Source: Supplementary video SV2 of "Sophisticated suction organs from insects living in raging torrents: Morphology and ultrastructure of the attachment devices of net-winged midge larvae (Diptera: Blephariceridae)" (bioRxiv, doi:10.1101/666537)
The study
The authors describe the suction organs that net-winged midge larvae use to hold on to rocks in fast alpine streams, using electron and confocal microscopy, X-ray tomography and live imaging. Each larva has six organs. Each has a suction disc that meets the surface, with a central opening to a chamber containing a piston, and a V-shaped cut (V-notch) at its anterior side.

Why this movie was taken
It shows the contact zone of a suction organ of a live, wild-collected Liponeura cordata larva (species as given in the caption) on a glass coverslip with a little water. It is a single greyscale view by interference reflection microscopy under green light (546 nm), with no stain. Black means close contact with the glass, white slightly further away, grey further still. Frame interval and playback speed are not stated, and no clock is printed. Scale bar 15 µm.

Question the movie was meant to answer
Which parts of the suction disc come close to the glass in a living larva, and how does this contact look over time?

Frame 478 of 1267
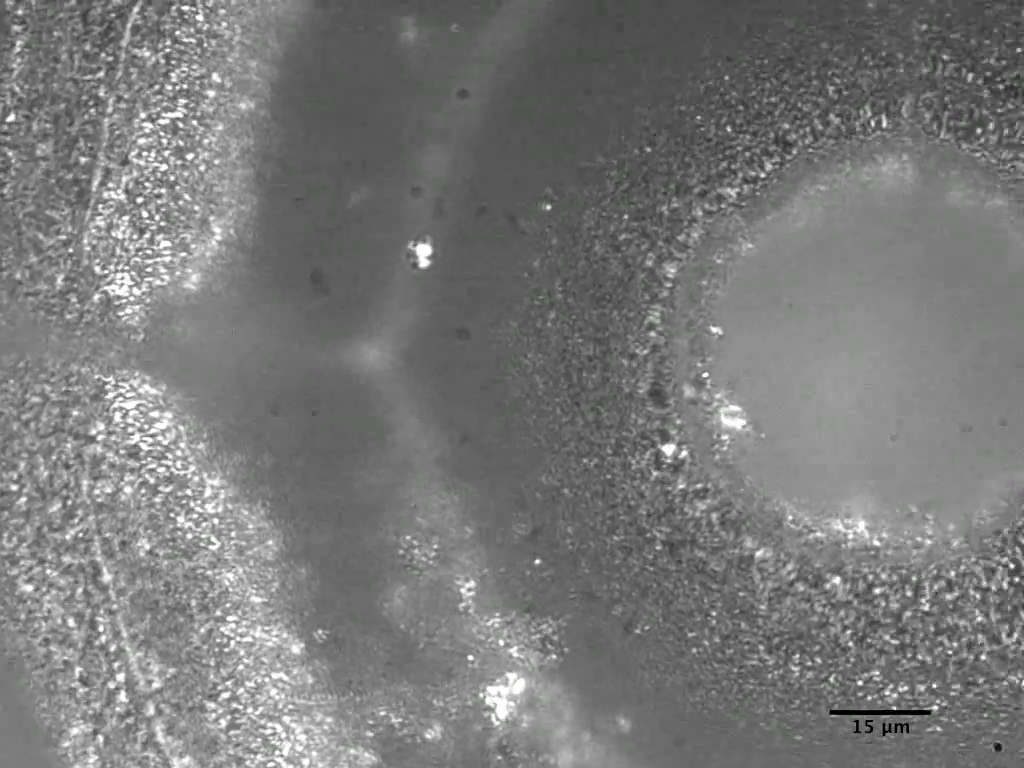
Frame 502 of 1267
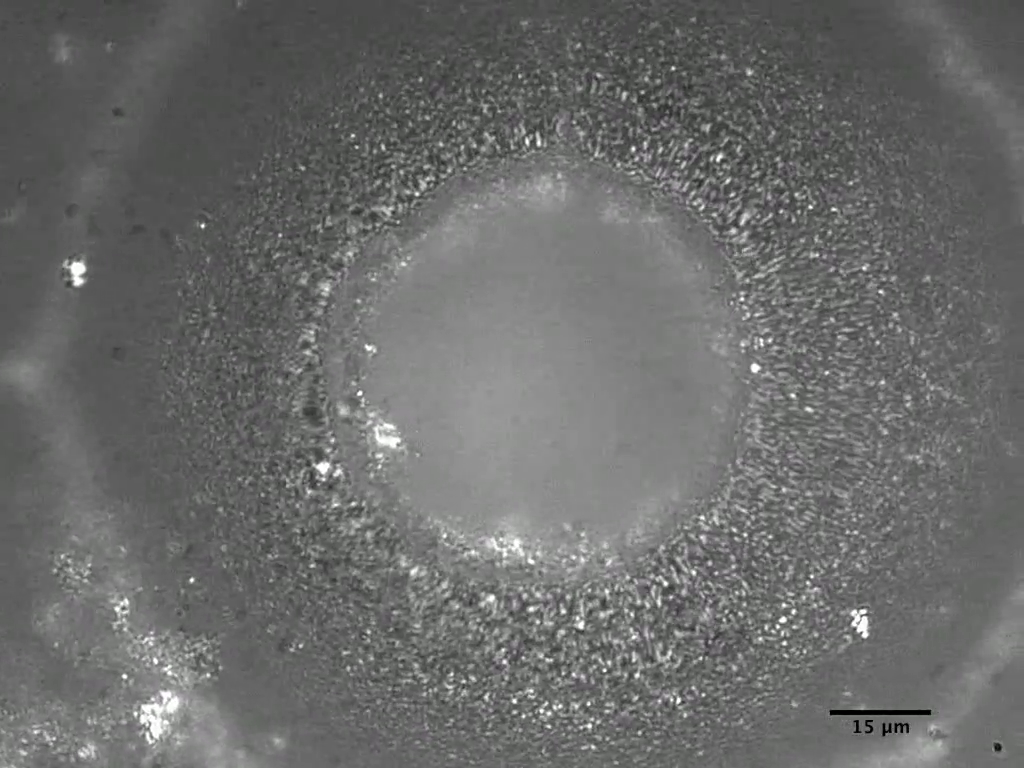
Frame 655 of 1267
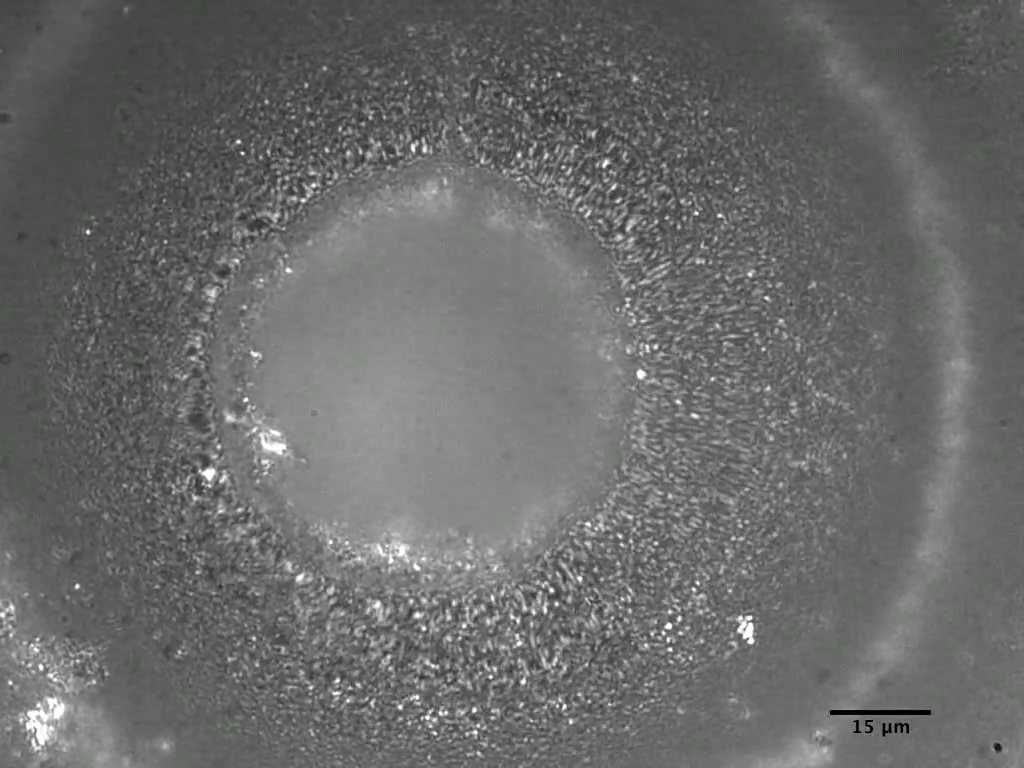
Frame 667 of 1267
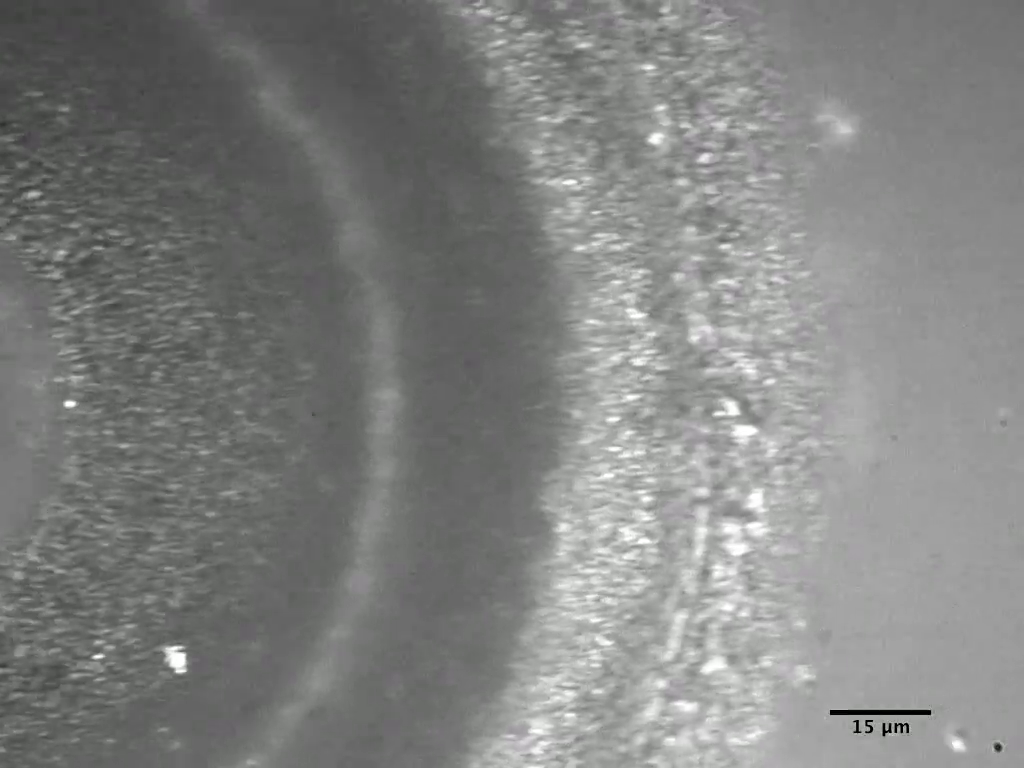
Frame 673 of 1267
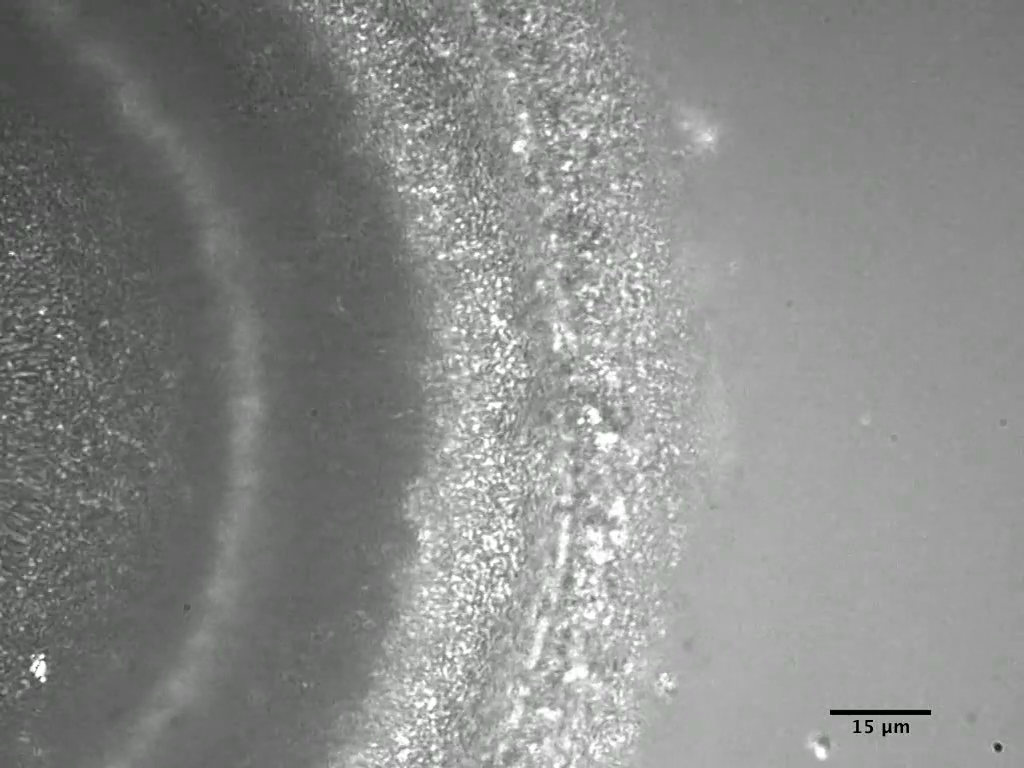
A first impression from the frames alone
A radial seam or cusp interrupts the texture of the inner contact ring on one flank. Seen: a short pale radial line with a small cusp in the opening's border recurs at the same place on the ring in frames 478, 502, 543-655 and 832. In frame 832 the ring changes texture beside it: finer points on one side, radially drawn-out elements on the other. The notes call the ring unbroken facing the notch but do not mention this flank feature. It persists through stage movements. Inference: it may be a cuticular suture or groove between an anterior and a posterior sector of the ring, a crease from loading, or a small channel linking the chamber to the raised zone. A channel would weaken the idea of the ring as a second barrier.

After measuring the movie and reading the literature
Apparent sucker seam fades with each pulse
In one sucker of one live larva, a short pale line at the edge of the central hole looks like a fixed seam in some still frames, but it faded in all three pulses measured and returned after the first two, leaving a small local irregularity of unknown nature.

Net-winged midge larvae hold on with suction discs whose innermost contact ring, made of short microtrichia, surrounds the hole to the piston chamber. The first reader saw a pale radial line and cusp on one flank of this ring and suggested a suture, crease or channel. The decisive tests (electron microscopy of the same organ, a focus series, tracers, more organs) cannot be done here. What follows concerns one organ.

The streak is there, at about 278 degrees, a quarter turn from the notch, in frames 478, 502, 544 and 628. It is some 3-5 µm long in a ring more than 15 µm wide. It is not persistent: with the stage still, contrast fell from 14-18 grey levels to 1-3 in three of three collapses, about 36-39 frames apart. Frame 832, offered as a good example, matches the state in which the line is missing.

Most of the ring changes with it. Speckle at the rear and flanks is replaced and partly inverts (correlation to -0.59), while the patch facing the notch stays at 0.95 or above. That argues against whole-field focus or drift. Interference contrast turns small movements into large brightness changes; whether the hairs move vertically, sideways, or the disc tilts was not separated, and the driver is unknown.

Some measurements go against dismissing the site. Its texture dip stays through both phases, with only 0.5-8% of the ring lower in the 14 frames printed. The cusp is the second largest outward bump in each phase, although the rough trace moves it by 12 degrees. But about six other dips are as deep or nearly so, and the change from points to radial elements is a gradient that starts before the line. No partner was seen on the opposite flank. SV4, the one testable movie, shows none, at lower magnification.

The paper reports no seam. Fig. 4 appears to show this organ but stops short of this flank, and its species name disagrees with the SV2 caption. Fig. 5a shows fine radial lines all round. The paper does report pulsing in SV3 and piston-dependent contact in SV4. The nearest paper opened describes many 1 µm radial stripes round the hole in Blepharicera and already discusses leakage through them.

Conclusion: the persistent-seam reading fails. A small fixed irregularity, made line-like by the phase of the pulse, is the likeliest account (about 0.7). Suture is unlikely and channel very unlikely, but neither is tested directly.

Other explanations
The first is a contributor to the main explanation, not exclusive of it.
1. Small fixed defect, wear or missing microtrichia: about 0.5 as contributor. For: lasting dip (14 of 14 printed frames), same angle. Against: several dips as deep. No SEM test.
2. Cuticular suture between front and rear sectors: about 0.08. For: lasting dip and cusp, front-rear texture gradient. Against: no step at the line, no partner seen on the opposite flank by eye, no single seam in the cryo-SEM of Fig. 5a (another organ, low resolution).
3. Open leak channel: about 0.03. Against: the streak covers 3-5 µm of a >15 µm ring and is lost at each collapse. No flow test; interference microscopy cannot prove or exclude a leak.
4. Crease from loading: about 0.1. For: changes with the pulse. Against: most of the ring changes as much.
5. Stuck fibre: about 0.03. Against: it should not vanish in 3 of 3 collapses.
6. Stage, whole-field focus, illumination or splicing: unlikely as main cause, since the anterior patch is steady. Local defocus through disc tilt is not excluded.

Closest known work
Nearest opened: PMC7286893 (Sci Rep 2020, Blepharicera; passages read). Same: radial features about 1 µm wide around the central hole, discussed as possible leak channels or pressure-transmitting spaces. Differs: many stripes all round, another genus, no live pulse at this scale in the passages read.
PMC8565926 (eLife 2021, Hapalothrix; passages read). Same: live interference imaging, contact around the central opening, more contact when the piston is raised. Differs: no inner-ring seam in those passages.
PMC4077296 (octopus sucker hairs; abstract only, not opened).
Left as new: only that one small site in one organ changes its look with the pulse. Nothing retrieved describes it, which is a limited search, and it is too small to count as a finding.

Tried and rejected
Border by texture threshold failed on debris inside the hole (discarded). Replaced by a hand-set border and a least-cost path, whose cusp position is unstable between phases. Patch displacement gave up to about 1.7 px on the upper-left flank with errors of 0.8-0.9, too poor to claim sideways motion. No paired seam by eye on the opposite flank. No line in SV4. Not done: matched-window comparison for line contrast, pulse rate in SV3, viewing SV1; no calls remained.

